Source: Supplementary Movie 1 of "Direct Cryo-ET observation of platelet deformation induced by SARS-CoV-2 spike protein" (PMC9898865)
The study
The authors isolate platelets from healthy human donors, mix them with purified S protein, and examine them by live imaging, cryo-electron tomography and binding assays.

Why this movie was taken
It is the live-imaging comparison of platelets with and without S protein on three coatings. Label-free DIC; no fluorescent markers. Six panels: left column control, right column S protein; rows are (A) collagen I, (B) poly-L-lysine, (C) fibronectin. Platelets were preincubated for 4 h at 37 °C with S protein (20 µg/ml in the matching figure; not stated for the movie) or its buffer, left to settle for 15 min in the coated chamber, then filmed at 37 °C for about 1 h, one frame every 2 min. In the matching still figure, fibres on the collagen coating are marked as collagen I. Each panel has its own clock in minutes; the collagen clocks are out of step with the others, and the clocks appear to restart as the sequence repeats. Scale bars 5 µm.

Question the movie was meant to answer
Do the shape and behaviour of platelets differ with and without S protein, and does this depend on the coating?

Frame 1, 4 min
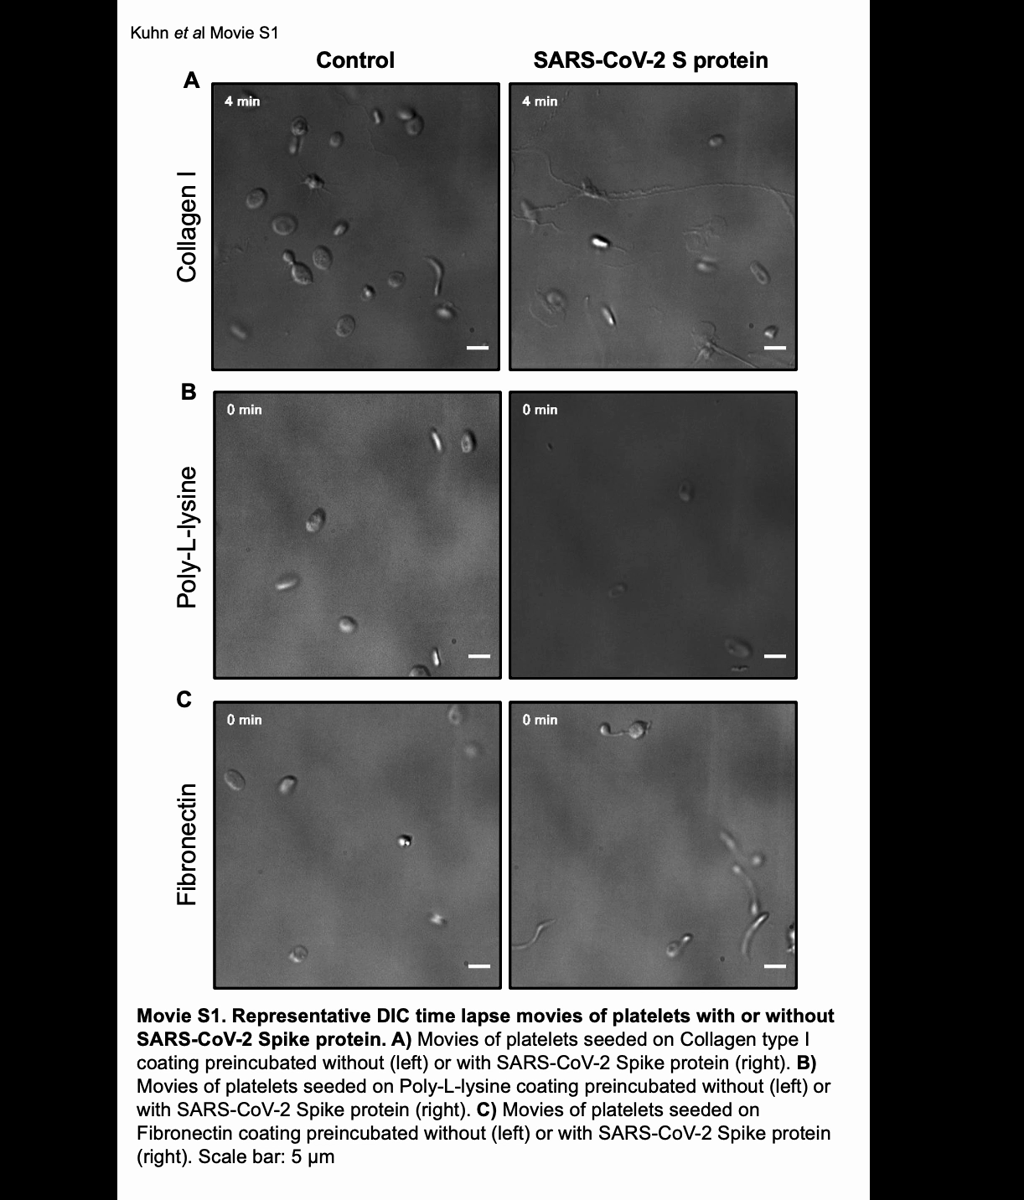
Platelets are small, anucleate fragments of megakaryocytes that circulate as discs, held flat by a coiled marginal band of microtubules and a spectrin-actin membrane skeleton. When they adhere and activate, actin normally drives filopodia and then spreading lamellipodia while the marginal band is rearranged. The coatings offer different cues: collagen I engages integrin α2β1 and the activating receptor GPVI, fibronectin engages integrins such as αIIbβ3 and α5β1, and poly-L-lysine holds cells mainly by charge. The experiment asks whether S protein alters shape, and whether it needs a particular surface to do so.

Most control platelets are still resting-like, appearing as smooth ovals face-on or thin rods that are probably discs on edge. A few on collagen differ: one is spiky, as in early activation, one is paired or budded, and one is long and curved, so odd shapes are not exclusive to S protein. With S protein, the clearest difference is on fibronectin, where several platelets are elongated, beaded or tailed; the few on poly-L-lysine remain rounded. On collagen, the long threads are probably collagen fibres, with irregular cells apparently attached to them. Where the clock reads 0 min, these shapes predate filming and could reflect the 4 h preincubation, settling, or both. The collagen panels already read 4 min, so shapes there may have arisen during filming.

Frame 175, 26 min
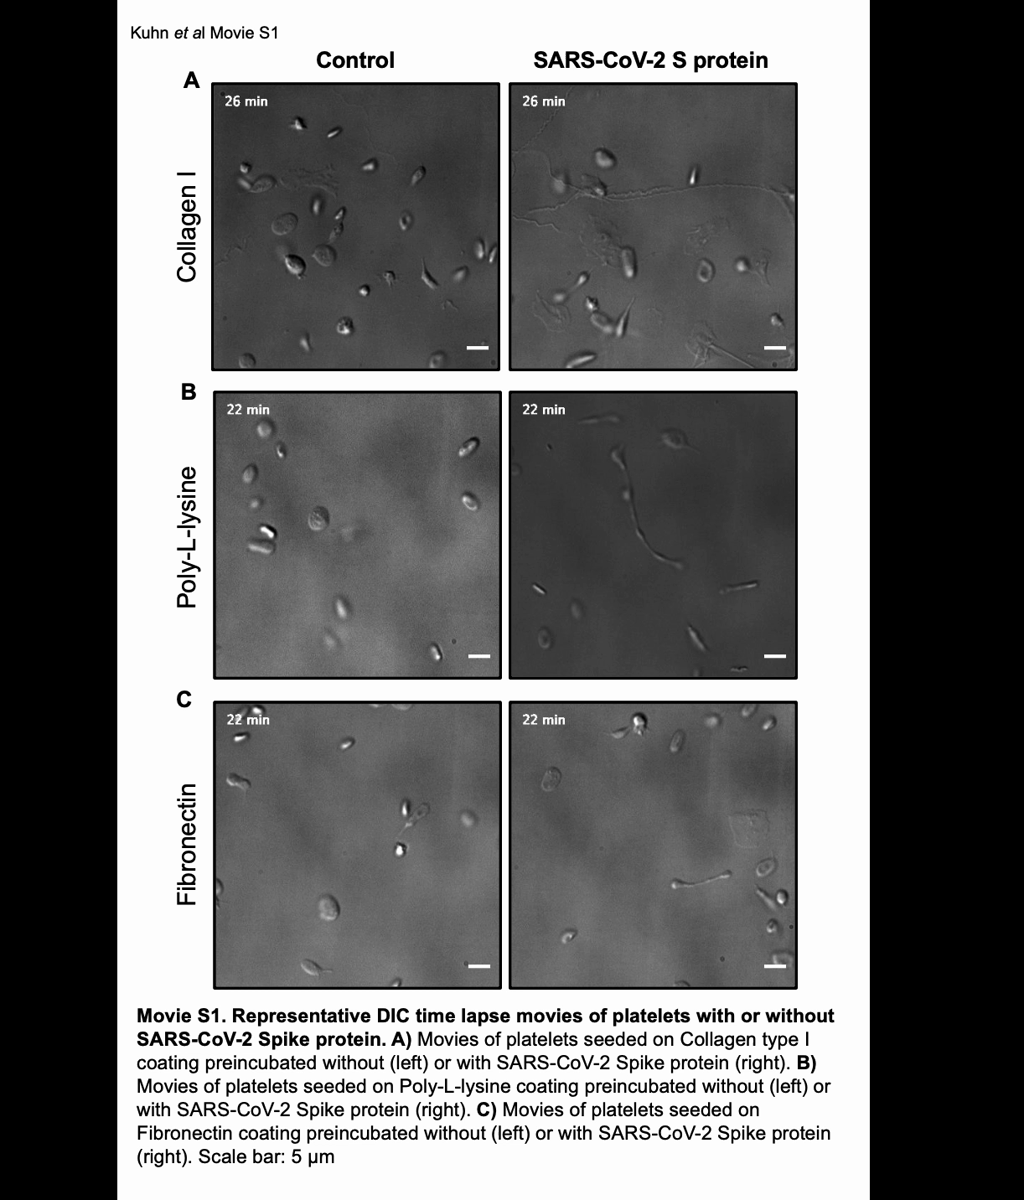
Elongated platelets now appear on poly-L-lysine with S protein too, while the matching controls stay oval or rod-like. A paddle-shaped one is present by 10 min, and a beaded strand about 33 to 35 µm long at 20 and 22 min. The strand is absent at 18 min and complete at 20 min, so it arrived already formed, probably deformed during preincubation through actin and microtubule remodelling, although joined platelets could look similar. On fibronectin with S protein, another beaded strand, about 20 to 23 µm long, drifts through between 14 and 18 min. A dumbbell of similar form is there in each frame from 2 min, pivoting about one attached end until both ends lie on the coating at 20 min.

Collagen drives a separate response. A spiky control platelet flattens into a thin, ruffled sheet by about 14 min, and an S-protein platelet, raised at 6 min, spreads into one over the same time. Such spreading fits α2β1 and GPVI signalling to actin, and it does not require S protein. An S-protein platelet on fibronectin does it faster, raised at 8 min, spiky at 10 min and flat by 12 min. Odd control shapes persist: the curved platelet on collagen becomes tapered, and one on fibronectin has thin processes.

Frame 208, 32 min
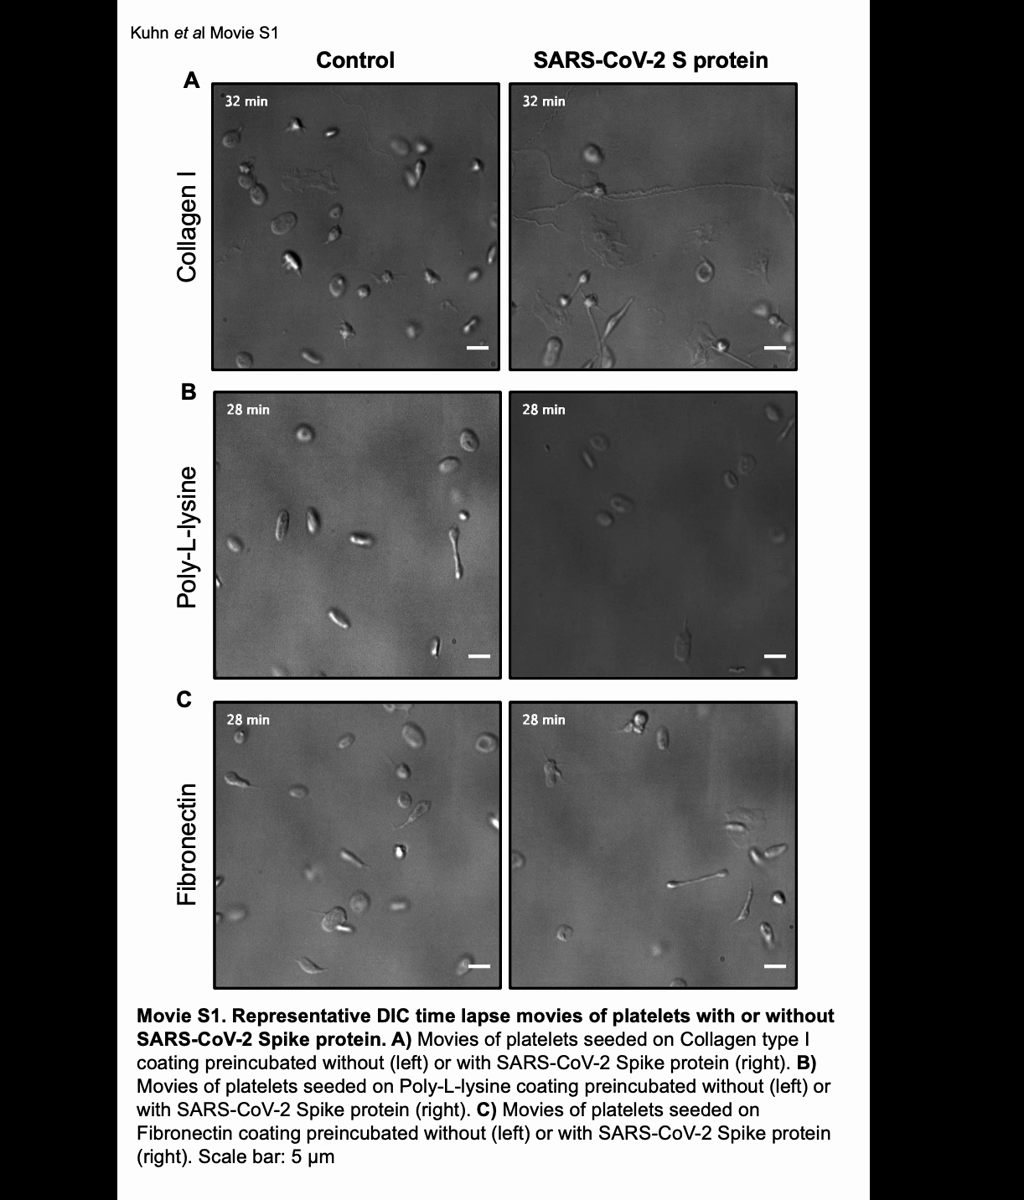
Collagen is now pushing more control platelets into filopodial activation. The long, tapered platelet shortens over about 4 min into a compact, spiky body, and a rounded neighbour sprouts points. This probably reflects GPVI and α2β1 signalling to actin, with myosin contraction and loss of the marginal band's elongated support. The already spread sheet stays in place. With S protein, one flattened platelet instead draws in its thin margins between about 26 and 32 min, leaving a small ruffled body, so spreading can reverse. Compact platelets also sit at the ends of thin stalks, which could be their own tethers or collagen fibres.

On poly-L-lysine, the S-protein strand drifts while keeping its beaded form, then leaves the field, and mostly oval platelets replace it. Its visible length falls from about 35 to 23 µm by 26 min, by contraction or because one end tilts out of focus. Its form therefore holds for minutes without firm attachment. A dumbbell-shaped platelet about 13 µm long also enters the control field, so elongation there is not confined to S protein. On fibronectin with S protein, the dumbbell, now held at both ends, barely changes, suggesting a stable deformation rather than ongoing extension.

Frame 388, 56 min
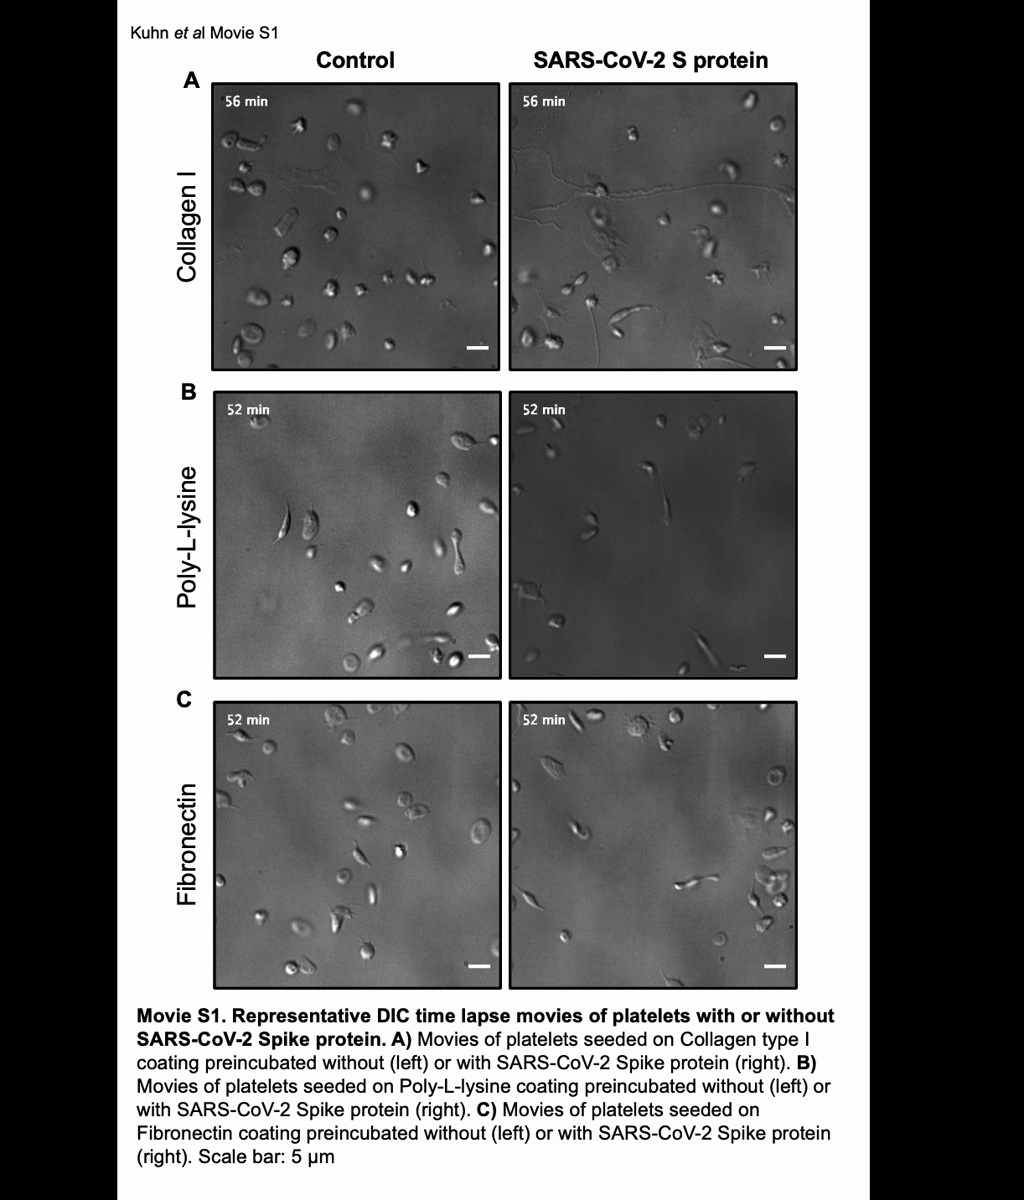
A control platelet on poly-L-lysine now deforms in place: it narrows from an oval into a pointed, slightly curved spindle over about 20 min, reaching about 11 µm from tip to tip. Microtubule and actin remodelling could do this without S protein, although a disc tilting onto its edge may contribute. The control dumbbell beside it keeps its place but shortens slowly, from about 13 to 11 µm. With S protein, one platelet also stays at its site: a tailed teardrop at 28 to 32 min, it is about 10 to 11 µm long by 34 to 38 min, rocking between broad and thin views. Elongation in place therefore looks alike in both conditions.

On fibronectin with S protein, the dumbbell holds about 14 to 15 µm until 46 min, then shortens; contraction or release of one end could explain this. A compact platelet there becomes a broader disc with a spiky rim, probably integrin-driven spreading, and others collect near a spread cell whose outline fades from about 48 min.

Collagen shows more compact, spiky platelets in both conditions, consistent with continuing GPVI and α2β1 activation. With S protein, a smooth disc becomes lobed between 36 and 38 min, and a fibre-attached rod about 10 µm long gives way to a spiky body between 52 and 54 min. The S-protein effect would therefore be a difference in frequency, which needs counting.

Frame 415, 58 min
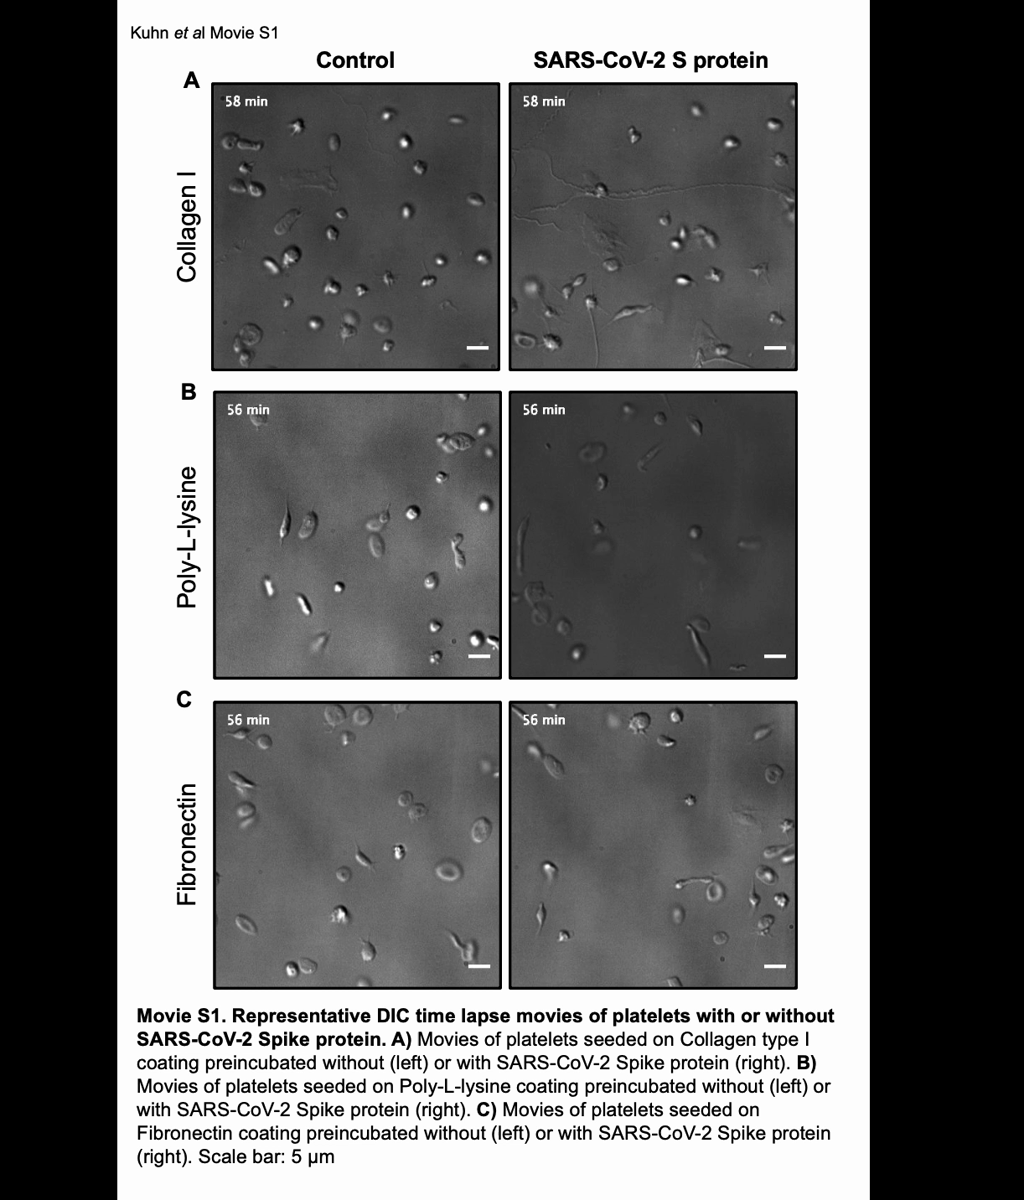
Elongation in control platelets proves reversible. The control dumbbell on poly-L-lysine draws its two swollen ends together over about 4 min, from about 11 µm at 52 min to 9 µm at 56 min, when it is a short hourglass; this speeds up a slow shortening already under way. Actomyosin contraction or microtubule rearrangement in the narrow bridge could pull the ends in, as could one end losing its hold on the coating. The pointed spindle holds its shape and its oval neighbour only curves slightly, so shortening is not a uniform response across the field. A second elongated control platelet appears out of focus, probably drifting past.

On fibronectin, a tailed control platelet becomes compact and rough-edged, which suggests activation without S protein. With S protein, the anchored elongated platelet remains, shorter than before and now touching or overlapping a rounded one; adhesion between them is not established.

On collagen, the flattened control sheet persists while loosely held platelets exchange around it. Elongation is therefore neither permanent nor exclusive to S protein, and snapshot counts would miss this turnover.

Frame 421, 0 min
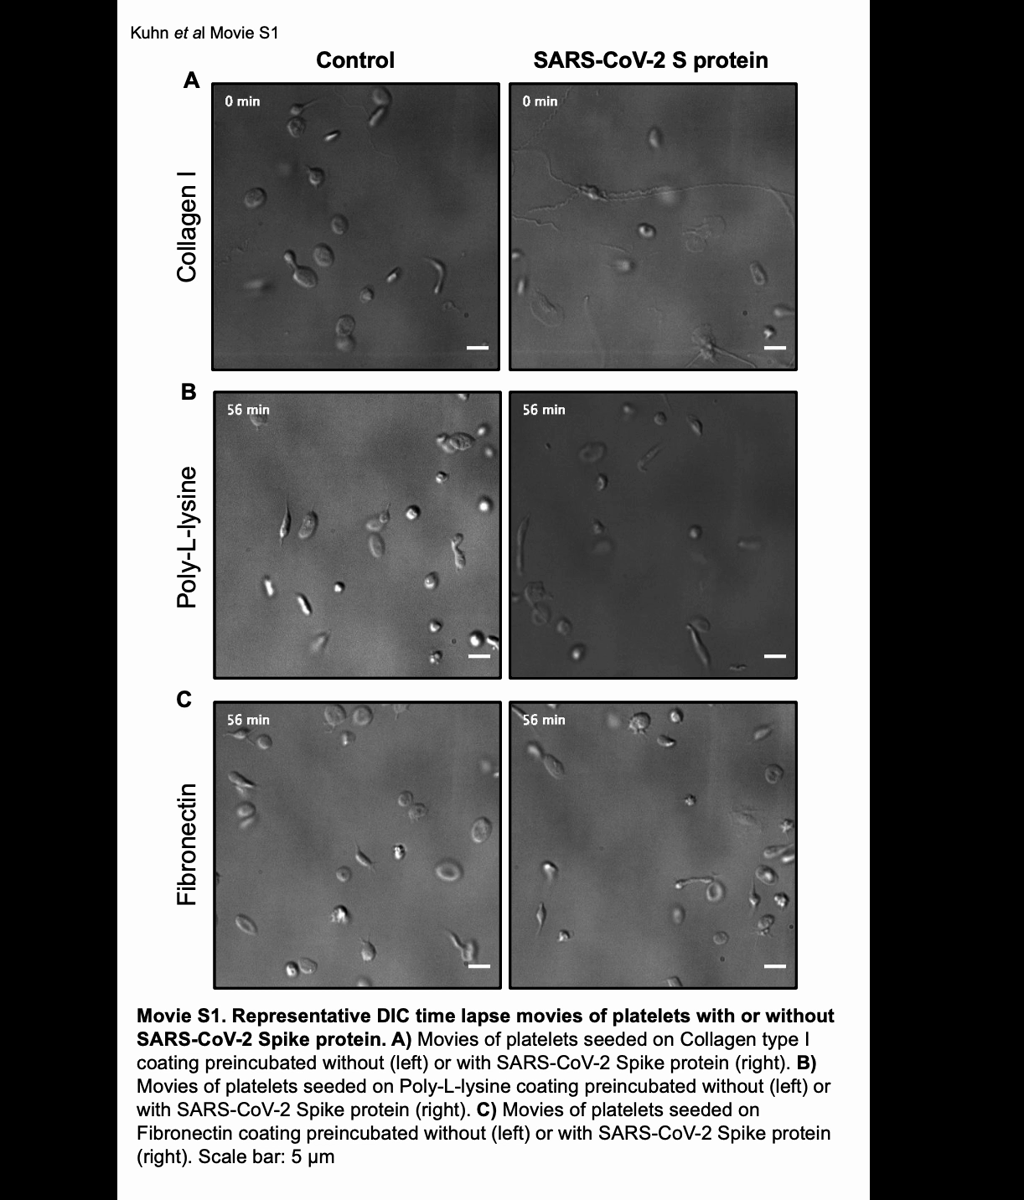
The platelets on collagen have not reverted to resting shape: that sequence has restarted at 0 min, while the poly-L-lysine and fibronectin panels hold at 56 min with unchanged cells. The restart sets the beginning of the collagen response beside its end.

Control platelets begin mostly as smooth discs, with the budded and curved cells among them, and after 58 min many are compact and spiky, with a few flattened sheets. Platelets with S protein follow a similar course, though some faint, flattened cells are already present at 0 min. Both fields also become more crowded, so capture of settling platelets adds to shape change, probably through α2β1 and GPVI.

With S protein, one thin stalk is already there at 0 min without the compact platelet that later sits at its tip. That settles my earlier doubt for this cell: the stalk is probably a collagen fibre, not a tether the platelet grew. Fibre-bound platelets could therefore be mistaken for S-protein-induced protrusions.

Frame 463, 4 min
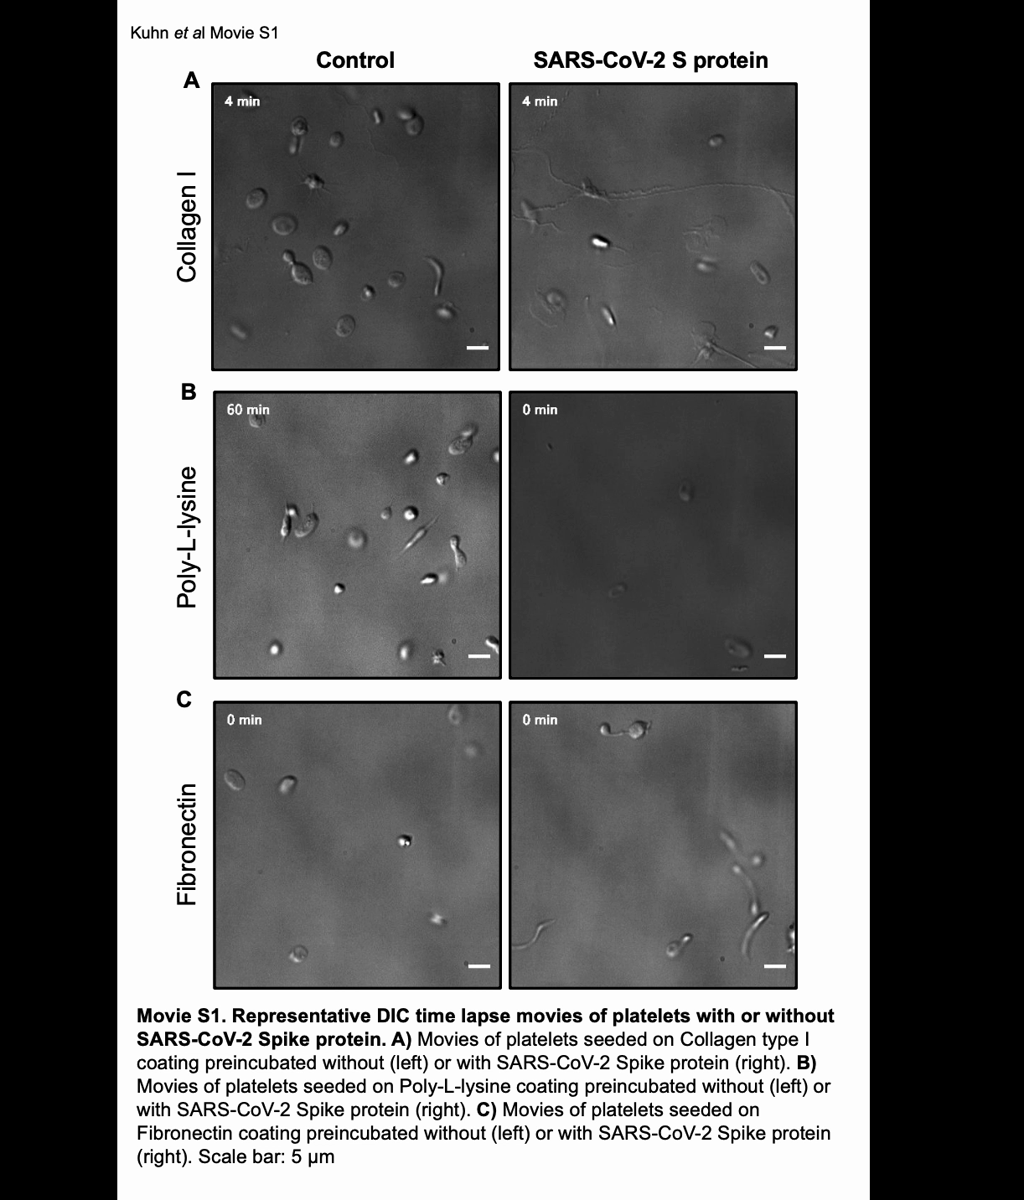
Platelets with S protein on fibronectin were already deformed when filming began. That sequence restarts at 0 min with long, wavy, beaded and tailed cells beside sparse, mostly compact controls. By 60 min the control field is crowded and includes spindles, tails and spiky cells. The early contrast therefore probably arises during preincubation or settling, while adhesion and integrin signalling later narrow it. Poly-L-lysine differs: its few S-protein platelets at 0 min are compact, so the elongated ones seen later arrived or formed during filming. A spiky-rimmed cell there has a long, thin process by 60 min, either an extended filopodium or a membrane tether.

On collagen, a nearly smooth control platelet becomes spiky within 2 min and bristles with processes by 4 min, probably through rapid GPVI and α2β1 signalling to actin. With S protein, a platelet is on a fibre by 4 min, irregular in outline. A rounded platelet also lies over the thin, folded sheet at 4 min, where the sheet was bare at 0 and 2 min. This is a loosely held cell above a spread one, not a single cell gaining a rim.

